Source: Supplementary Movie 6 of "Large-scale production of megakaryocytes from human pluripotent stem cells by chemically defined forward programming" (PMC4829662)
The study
The authors express three transcription factors (GATA1, FLI1, TAL1) in human pluripotent stem cells to turn them into megakaryocytes, collect platelets from these in culture, and test the platelets against donor platelets.

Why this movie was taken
It is part of the in vivo test of platelet function. Culture-made human platelets, labelled with Calcein-AM (green, marks live platelets with intact membranes), were injected through the carotid artery into immunodeficient, macrophage-depleted NSG mice (50 million per mouse). From 15 min later, the wall of a cremaster muscle vessel (an arteriole, per the figure legend) was injured with a laser. Mouse platelets are not labelled. Single panel: bright field (grey) with green fluorescence, intravital confocal microscopy. Printed clock about 12 s to 1 min 28 s, 240 frames, about 0.3 s apart on average; played at 5-fold speed. Scale bar 10 µm. Movie 5 is the donor-platelet counterpart. Not stated: which stem cell line, the moment of injury, flow direction.

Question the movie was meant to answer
How do the transfused human platelets behave in the vessel and at the injury site over time?

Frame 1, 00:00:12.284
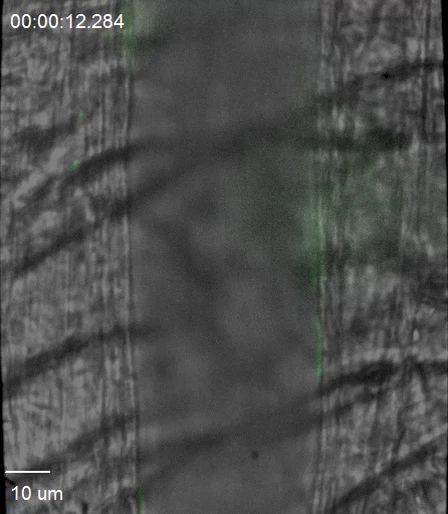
This is a living cremaster arteriole with a lumen about 40 µm wide, bounded by endothelium and the surrounding vessel wall and crossed by darker fibres of the muscle bed. Blood fills the lumen, but red cells probably pass too fast to resolve, leaving it smooth and grey. Intact endothelium normally keeps platelets quiet by releasing nitric oxide and prostacyclin and by hiding collagen. In arterioles generally, red cells push platelets toward the wall, where they can sample damage. Laser injury disturbs that barrier: platelets can then attach through GPIb and von Willebrand factor, activate, and bind one another through αIIbβ3 and fibrinogen. The experiment asks whether culture-made human platelets can join this response alongside unlabelled mouse platelets.

For now, no discrete labelled platelet or platelet mass is evident in the lumen. Calcein-channel signal lies mainly along the wall: a thin streak about 13 µm long, too long for a single resting platelet, with a diffuse haze upstream or downstream of it that extends into the tissue. These could be flattened or lined-up platelets, wall cells that took up dye, or autofluorescence. Whether the laser has already fired cannot be told, so this signal serves as the baseline against which new adhesion must be judged.

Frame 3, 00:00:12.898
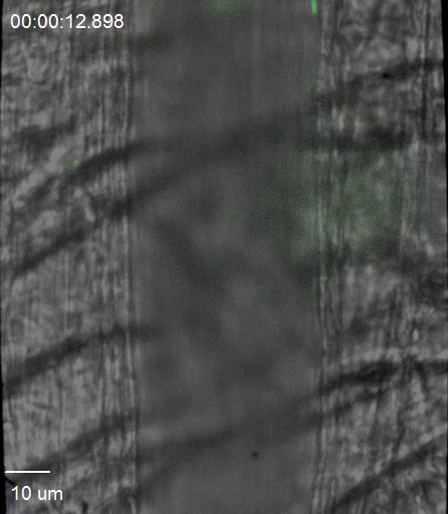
The human platelets are mostly circulating past the intact-looking wall rather than holding onto it. The calcein streak along the endothelium is almost gone within 0.3 s, while short-lived signals appear elsewhere: along the opposite wall, within the lumen, and then as a bright, short streak near the wall at one end of the field, with a blurred patch in mid-lumen. Dye-loaded wall cells or spread platelets could not relocate this quickly, so the earlier streak was probably one or a few moving platelets drawn out by their travel during image capture, and the "flattened platelet" reading should be dropped.

Their retained calcein suggests intact membranes after transfusion. Several pass close to the wall, consistent with margination, although slower near-wall flow also makes cells there easier to catch. The tissue haze stays put and is probably background or out-of-focus signal. No platelet is seen to arrest, and no clot or clear laser damage has appeared.

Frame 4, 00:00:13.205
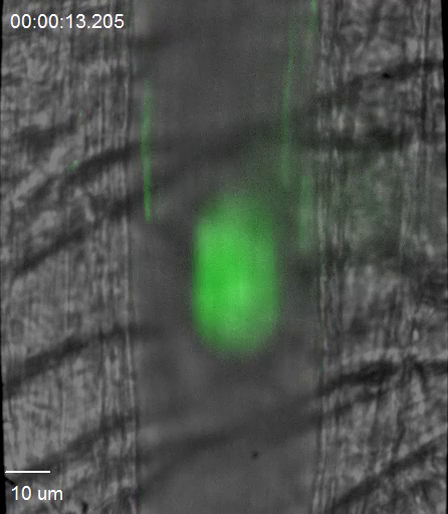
Blood flow has carried a large calcein-loaded body into view, and it is unlikely to be a thrombus. It appears within 0.3 s in mid-lumen, clear of both walls, whereas platelets would have to accumulate at damaged wall over seconds. It is about 18 µm across the flow, far wider than a 2–4 µm platelet, and its rounded, 37 µm length fits an object smeared by travel during exposure. It is probably a megakaryocyte or large fragment carried over from culture, or a platelet clump. Blur from lying above or below focus may exaggerate its size, though its brightness suggests a heavy dye load.

Single human platelets also pass beside both walls as narrow streaks roughly 30 µm or longer, implying at least 0.1 mm/s and supporting free flow near the endothelium. The central body is smeared no more than these, so it may lie nearer the upper or lower wall than mid-stream. Arrest and injury remain unproven; the next frames must show whether it stays.

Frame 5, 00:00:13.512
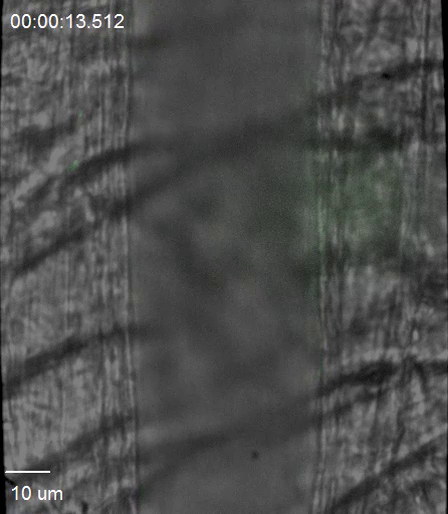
Flow has cleared the large calcein-loaded body from this stretch of arteriole, so it was travelling with the blood and not attached to the wall. To leave the field within 0.3 s it had to move at least about 0.23 mm/s, whichever way the blood runs. A thrombus anchored through von Willebrand factor and αIIbβ3 would not normally vanish whole this quickly, and no labelled remnant marks where it had been. Its identity as a carried-over megakaryocyte, large fragment or loose platelet clump remains unsettled.

The platelets beside both walls have gone too, leaving no obvious labelled cell held on the endothelium. This fits intact, non-adhesive endothelium, and the human platelets have not visibly begun sticking on their own. The haze beside one wall and a tiny spot in the opposite tissue persist, so they are probably autofluorescence or dye held outside the flow. Laser damage is still not evident, and unlabelled mouse platelets could go unseen.

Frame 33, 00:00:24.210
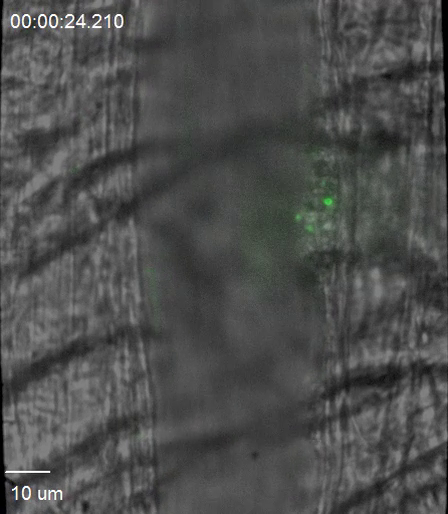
The injured wall has begun to form a hemostatic plug, and human platelets are joining it. The record pauses between 14.4 and 16.8 s; before the pause the endothelial border is straight, after it about 23 µm of wall is granular and bulging, so the laser almost certainly fired in that gap. A calcein-loaded, platelet-sized body about 2 µm across is already held at 16.8 s and has kept its place for 7 s, the first clear arrest here. A second is held nearer the lumen by 21.4 s and a third at the luminal edge by 24.2 s, as expected if the plug grows outward. Probably GPIb and collagen receptors catch the first cells, then αIIbβ3 and fibrinogen link newcomers.

Most of the mass is unlabelled, probably mouse platelets mixed with damaged wall cells. Other human platelets stream past uninjured endothelium; one, seen in three successive frames along the opposite wall at about 0.15 mm/s, fixes the flow direction. Retained calcein suggests intact membranes but not activation.

The arteriole is also constricting: just upstream of the plug the lumen has narrowed from about 40 to 36 µm, the uninjured opposite wall moving inward too, so smooth muscle is probably contracting.

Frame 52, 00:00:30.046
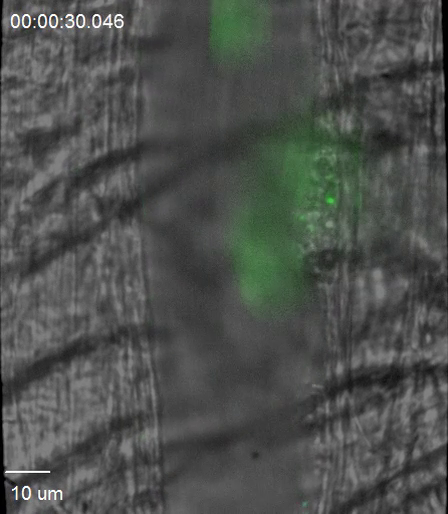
The plug is holding its human platelets but has grown little over these six seconds. The brightest captured platelet has now stayed put for about 13 s, and the other two also keep their places while fresh platelets stream past. That stability probably reflects αIIbβ3-fibrinogen bonds resisting arteriolar shear. Another labelled cell appears beside the brightest one at 28.2 s but is not distinct afterward, perhaps a brief, failed attachment. The two platelets nearer the lumen have dimmed to about half, and the brightest has begun to dim too, which could mean bleaching or calcein loss after activation.

Large calcein bodies also pass: one about 17 µm across at 25.1 s is gone by 25.4 s, and a diffuse one lies over the plug's upstream shoulder at 29.7 s and beside the plug at 30.0 s, so it is probably moving with the blood. Because their widths repeatedly come out near 17–18 µm, they are more likely platelets or small clumps blurred above or below focus than megakaryocytes, which I favoured earlier.

Constriction continues: the lumen is now about 35 µm wide on both sides of the plug.

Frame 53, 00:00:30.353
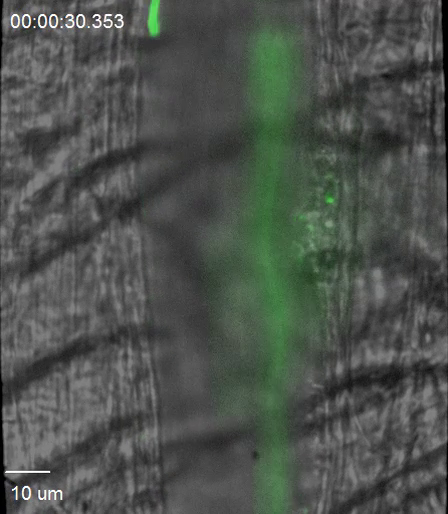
The plug keeps its human platelets but gains none, as the blood carries off the calcein-loaded body that lay beside it. That body has left the plug edge within 0.3 s, so it was passing, not attaching; being near the injury is not enough, and a platelet must probably also form bonds before shear sweeps it away. The three held platelets have not shifted. The one at the luminal edge is still distinct though dimmer than a few seconds ago, so it remains bound while its calcein signal falls.

In mid-lumen, a labelled platelet or several in file leave a streak at least 105 µm long. If one cell made it, it travelled at 0.35 mm/s or more. The streak is only about 8–10 µm wide, which supports blurred platelets over megakaryocytes. It bows slightly toward mid-lumen beside the plug, perhaps because blood is steered around the bulge. Along the opposite, uninjured wall, a sharper, short streak is probably a slower near-wall platelet.

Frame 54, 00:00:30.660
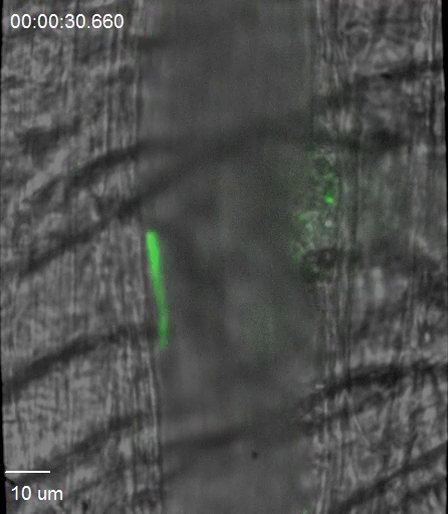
The plug is stable over this 0.3 s, while a human platelet slides past the uninjured endothelium opposite without sticking. That platelet leaves a sharp streak about 27 µm long and only 2–3 µm wide, its width fitting one in-focus platelet. The streak follows the slope of the wall within a few micrometres, as near-wall flow would carry it, and its weaker end probably reflects a drift out of focus or a change in speed. If it is the cell seen entering along this wall one frame earlier, it advanced about 70 µm, or roughly 0.23 mm/s, but that link is unproven. I called that earlier cell slow from its short streak, but the field edge cut the streak off, so its speed is unknown.

The mid-lumen platelet stream has cleared. At the injury, the brightest held platelet has not moved, and weaker signal persists at the luminal edge; slight brightening above it is too faint to count as recruitment. Close passage alone is thus not enough for capture: intact endothelium probably offers little exposed collagen or bound von Willebrand factor.

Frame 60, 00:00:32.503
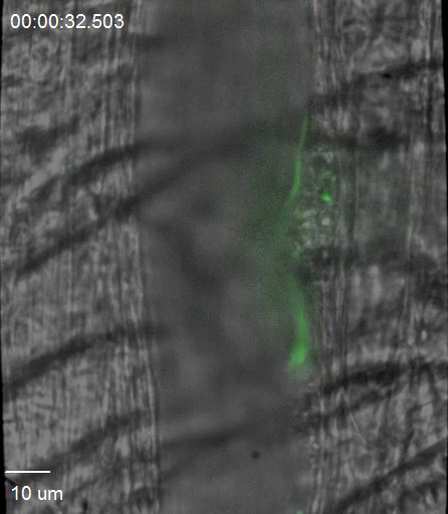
The plug now steers near-wall platelets around itself but still captures none. At 32.2 s a human platelet, or a few in file, follows the endothelium to the upstream shoulder of the plug. By 32.5 s a trail about 55 µm long starts near that point, bows roughly 5 µm into the lumen around the plug, and returns to the wall beyond. This strengthens the earlier guess that blood is deflected by the bulge. If one cell made both trails, it moved at about 0.2 mm/s.

The trail is faint and diffuse beside the plug, so the cell probably passed out of focus there, perhaps arching over it. It brightens downstream, where it may have refocused or slowed. Similar curved trails at 31.6 and 31.9 s also vanished within a frame.

The brightest held platelet, now in place for about 15 s, and weaker signal at the luminal edge persist. About 50 µm downstream, a small calcein point also stays beside the same wall, although no damage is visible there; it is probably a single human platelet arrested away from the plug, perhaps activated as it passed.

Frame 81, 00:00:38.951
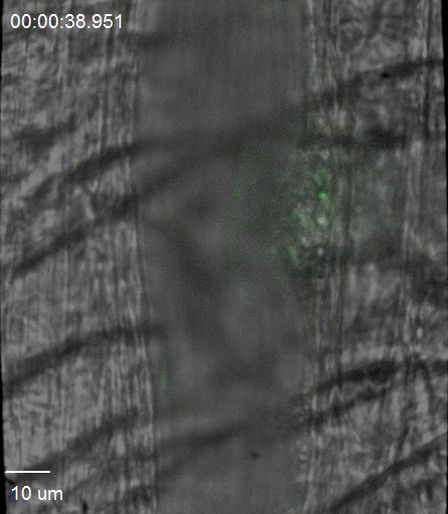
The plug has resumed slow recruitment, mainly at its downstream, luminal edge. By 33.4 s a small, dim calcein-loaded body is held there, about 4-5 µm farther into the lumen than the earlier plug edge, and it keeps its place for more than 5 s while other platelets come and go. Slower flow in the lee of the bulge probably gives αIIbβ3-fibrinogen bonds more time to form; one human platelet leaving that region along the wall at 32.8-33.4 s moved at only about 0.05 mm/s.

Several weaker calcein points now also show within the granular mass. They could be further small platelets or fragments, or cells shifting into focus. The brightest platelet has held for about 22 s but has lost nearly half its calcein signal.

The platelet-sized point arrested about 50 µm downstream stayed until about 38 s, so human platelets can stick for some 8 s away from the visible injury, if rarely. Most still pass: a wave on both sides of the lumen at 37.7 s is gone by 38.9 s. The arteriole keeps constricting, to about 34 µm on either side of the plug.

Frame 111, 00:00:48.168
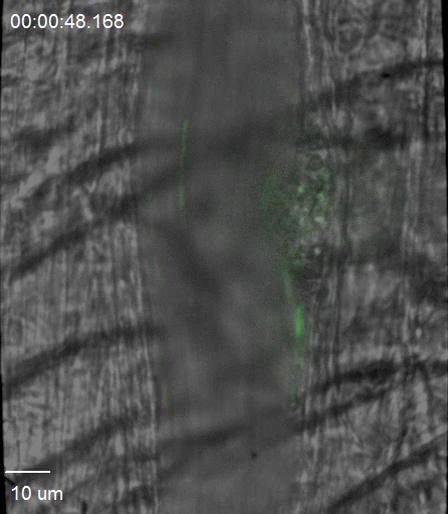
The plug's unlabelled part is still growing while its human platelets turn over at the surface. Between about 39 and 45 s the granular edge advances roughly another 2 µm into the lumen, probably by adding mouse platelets, and then begins to ease back. The human platelet at its luminal, downstream edge is gone by 39.9 s, after about 6 s; shear may have pulled it off, though it could have left focus. The brightest platelet, deeper in the mass, has now held its place for about 31 s, consistent with tighter bonding and shelter from flow inside the plug, while its calcein signal keeps falling smoothly. A second calcein point deeper in the mass stands out from 47.2 s, too recently to call arrest.

Human platelets keep reaching the injury: at 43.6 and 45.1 s, trails along the injured wall bend around the upstream shoulder, and at 48.2 s another runs back along the wall beyond the plug. A broad calcein haze over the luminal face at 40.5 s is gone by 40.8 s, so it was probably blurred passing cells. The uninjured opposite wall still captures none. The arteriole has narrowed to about 32-34 µm beside the plug.

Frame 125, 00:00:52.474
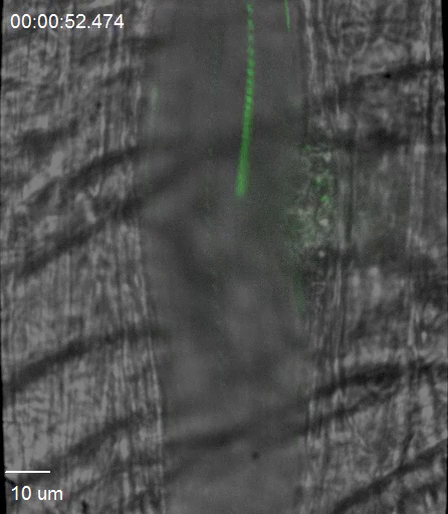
The plug is rearranging inside more than it is growing. The second calcein point, flagged last time as too recent to call arrest, has now stayed in view for about 5 s, so it is a held platelet. Between about 49.7 and 51.9 s it shifted nearly 4 µm relative to neighbouring granules, toward the wall and slightly upstream, ending beside the brightest platelet, which has now held for about 35 s. Because part of that movement is against the flow, simple pushing by the blood is less likely; platelets can pull neighbours together through actomyosin and αIIbβ3-fibrinogen links, though sinking into a pocket of slack or recirculating flow remains possible.

The surface still captures none. At 48.8 s a bright trail curved over the plug, sharp at both shoulders and blurred between, supporting passage over the bulge out of focus. Broad haze beside the plug at 50.3 s was gone by 50.9 s. Now a human platelet streaks at least 44 µm through the lumen, passing 10 µm or so clear of the plug; its regular beading may be tumbling or confocal sampling, not necessarily several cells in file.

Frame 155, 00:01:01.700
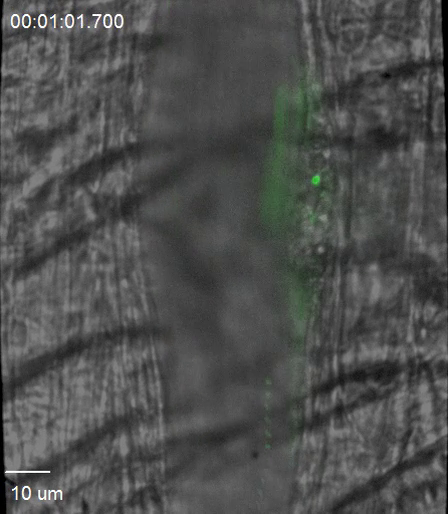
The plug has caught two new human platelets and is drawing them in, while its first captive fades in place. The platelet held since 16.8 s dims smoothly and widens but is still a weak patch at its old site near 60 s, so it has stayed bound for over 40 s. The surrounding granules keep their sharpness and this decline is gradual, which favours bleaching or dye leak over detachment or a focal shift.

The first newcomer appears at the luminal edge at 58.9 s, then creeps about 4 µm downstream along the mass and 2–3 µm inward by 61.7 s. The second, brighter and about 2 µm across, appears at 60.5 s and moves nearly 3 µm inward and upstream within about 1 s, so flow alone is an unlikely cause; platelet contraction could pull it in. The two end about 8 µm apart.

The unlabelled luminal edge has drawn back about 1 µm, so the plug is compacting or shedding loosely held cells while it recruits. Human platelets still pass the uninjured wall at 55.5 and 57.1 s. The broad calcein haze bowing around the plug at 61.7 s is probably blurred, deflected cells. Beside the plug the arteriole has narrowed to about 31 µm.

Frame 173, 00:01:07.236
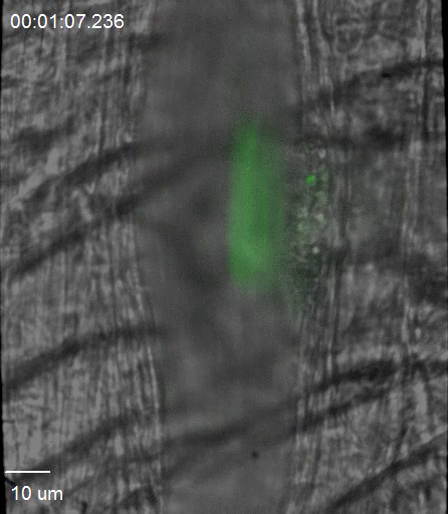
The plug is holding the bright human platelet caught at 60.5 s, so that cell now counts as arrested: it has stayed within the mass for nearly 7 s while flow continues. It ends about 1 µm from where it was at 61.7 s, but the neighbouring unlabelled granules shift with it, so the whole plug or vessel wall moved and the platelet's bonds appear to hold. It keeps its brightness until about 65 s, then falls to roughly half while the weaker newcomer also fades, which could mean dye loss after activation, bleaching or a small change in depth.

The luminal surface still gains no lasting layer. Calcein haze brightens over the plug at 62.6 s but is nearly gone by 63.5 s, and a platelet trail hugging the surface at 64.5 s has gone by 65.4 s. A platelet near the uninjured wall at 64.5 s also passes without sticking.

At 67.2 s a diffuse body about 12 by 39 µm lies in the lumen beside the plug. It was absent a second earlier, so it is probably blurred passing platelets or a small clump, not plug growth.

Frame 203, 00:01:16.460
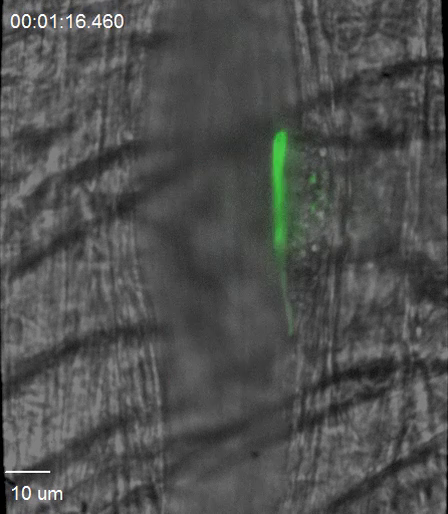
The plug has captured one more human platelet while keeping the one it already held, without growing into the lumen. A compact calcein-loaded cell, absent at 70.6 s, appears at 70.9 s, slides about 2 µm downstream over 1.5 s and then settles about 1 µm deeper, some 6-7 µm along the wall from the older one. It has stayed for over 5 s, so it is bound, and its arrival and slide point to a new arrest rather than a return to focus. Once settled it loses most of its brightness within about 2 s while the older cell does not, so bleaching alone is unlikely; dye leak or a shift in depth would fit. The platelet caught at 60.5 s has now held for about 16 s.

The diffuse body beside the plug was gone within 0.3 s, confirming it was passing. Now a sharper streak, about 3 µm wide and 45 µm long including a thin tail, skims the plug and bends back toward the wall. It is probably one or a few platelets steered around the bulge; the brighter stretch beside the plug could mean slower travel, better focus or several cells. The plug's unlabelled edge now lies about 2-4 µm behind its farthest reach near 45 s.

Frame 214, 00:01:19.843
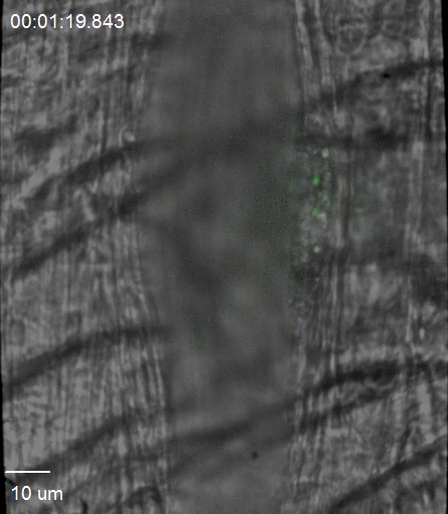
The plug is keeping its two clearest human platelets and has not captured the cell or cells that skimmed its surface. That bright streak is gone within about 0.3 s, leaving no new labelled body on the luminal face, so it marked passage rather than arrest. The two held points stay about 7 µm apart within the granular mass, giving residence times of roughly 19 s and 9 s. Their fixed spacing fits platelets anchored in a consolidated plug, probably through αIIbβ3-fibrinogen bonds. One point becomes brighter and more compact than at 76.5 s; since bleaching and dye leak cannot reverse, focus probably explains at least part of the earlier dimming.

Supply has not stopped: human platelets cross mid-lumen at 77.7 and 78.6 s. The second trail is about 90 µm long, implying at least 0.3 mm/s if one cell made it. Well away from the wall, such platelets have little chance to bind. The plug's luminal edge has not advanced.

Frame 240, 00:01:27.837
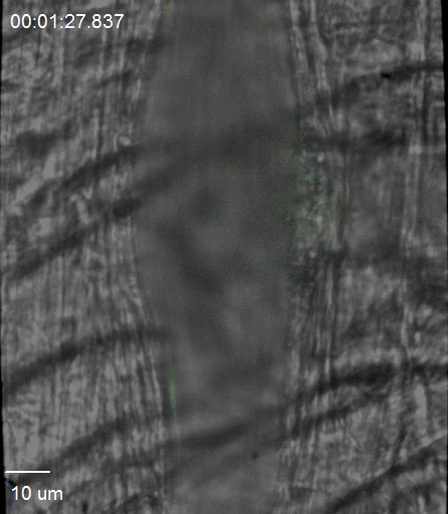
The plug persists at the end of the interval and still holds its human platelets, but they have dimmed until they hardly stand out. The brighter one, caught at 60.5 s, is compact at 81.4 s, then loses nearly half its signal by 82.3 s and most of it by 87.8 s while staying within about 1-2 µm of its place: at least 27 s of residence. The other clear point stays put for about 17 s as it dims, and a weak patch remains where the first platelet was caught. The refractile granules keep their sharpness, so the whole field has not gone out of focus; bleaching, dye leak, platelet spreading or small shifts in depth could each contribute.

Human platelets still circulate. One or several in file leave a trail at least 75 µm long in mid-lumen at 81.1 s. Others skim the uninjured wall at 82.6 and 83.8 s, but that stretch is clear by 85.1 s, so they did not adhere. Some 70 s after injury, human platelets have joined the plug selectively but sparsely, and its luminal edge lies about 2-4 µm behind its farthest reach. Away from the plug the lumen is only about 21-31 µm wide. A largely mouse-built, consolidated plug in a constricted arteriole would fit.

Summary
Flowing blood carries platelets along arteriole walls. Healthy endothelium keeps them quiet, whereas a damaged wall offers binding sites for GPIb and collagen receptors, and αIIbβ3-fibrinogen links then join platelets together. At 12-14 s, calcein-loaded human platelets streamed past a smooth wall. The record pauses from 14.4 to 16.8 s, almost certainly for the laser shot; afterward about 23 µm of wall is a granular plug already holding one human platelet, with three by 24.2 s. The first stayed for over 40 s, dimming smoothly. Later arrivals were few but clear: an edge cell (33.4 to about 39.5 s), one from 47.2 s, two at 58.9 and 60.5 s and one at 70.9 s. Several moved inward after attaching. The plug's unlabelled edge advanced until about 45 s, then drew back 2-4 µm. Most human platelets curved around it and left. Meanwhile the arteriole constricted within seconds of injury, from about 40 µm to roughly 21-31 µm away from the plug.

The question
The movie answers it partly. Human platelets circulate freely with retained calcein; in other work, culture-made human platelets likewise stayed in the blood of macrophage-depleted NSG mice at a constant level for at least two hours (PMC6976668). A few arrest at the injury (16.8-24.2, 33.4, 58.9-60.5 and 70.9 s), and at least the 60.5 s cell remains traceable to the end. Most pass, even close to the plug. Arrest is strongly but not perfectly selective: one platelet-sized calcein point stayed about 8 s (30-38 s) on wall with no visible damage, about 50 µm downstream. They join a mostly unlabelled, probably mouse-built plug as a sparse minority. In the donor-platelet counterpart, Movie 5, donor platelets also arrest a few at a time, at most about four together, and dim over some 20-30 s. One vessel each cannot show equivalence. The movie does not show activation, which receptors bind or total capture in depth.

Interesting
First, the arteriole narrows on both sides of the injury, while the lumen at plug level stays wider, about 36 µm at 87.8 s; surrounding fibres barely move. Movie 5 shows no such narrowing, though its record may begin after the injury. Smooth muscle probably contracts, perhaps to thromboxane or serotonin, with laser-damaged muscle failing locally. I am fairly sure of the narrowing, unsure of the cause. Test: laser injury after platelet depletion or thromboxane blockade, with smooth-muscle calcium imaging.

Second, the plug grows, shrinks and then stabilizes, and new human platelets are drawn 1-4 µm deeper, sometimes against the flow, while an edge cell is lost after 6 s. Rapid growth followed by shrinkage and stabilization, with a core and a looser shell, is described for mouse non-occlusive thrombi (PMC13004377). Contraction could explain the inward steps, local eddies could too. Confidence is moderate for the movement, low for the cause. Test: fast z-stacks with P-selectin and human-specific CD42b or CD41 antibodies, with myosin or P2Y12 blockade.

Third, held platelets dim without leaving. Bleaching is likely, since a fixed tissue spot and donor platelets fade too, but one cell lost most of its signal in about 2 s and another brightened again, so depth changes or dye leak from spreading or procoagulant platelets may add to it. Test: a membrane label that survives leakage, annexin V, and z-stacks.

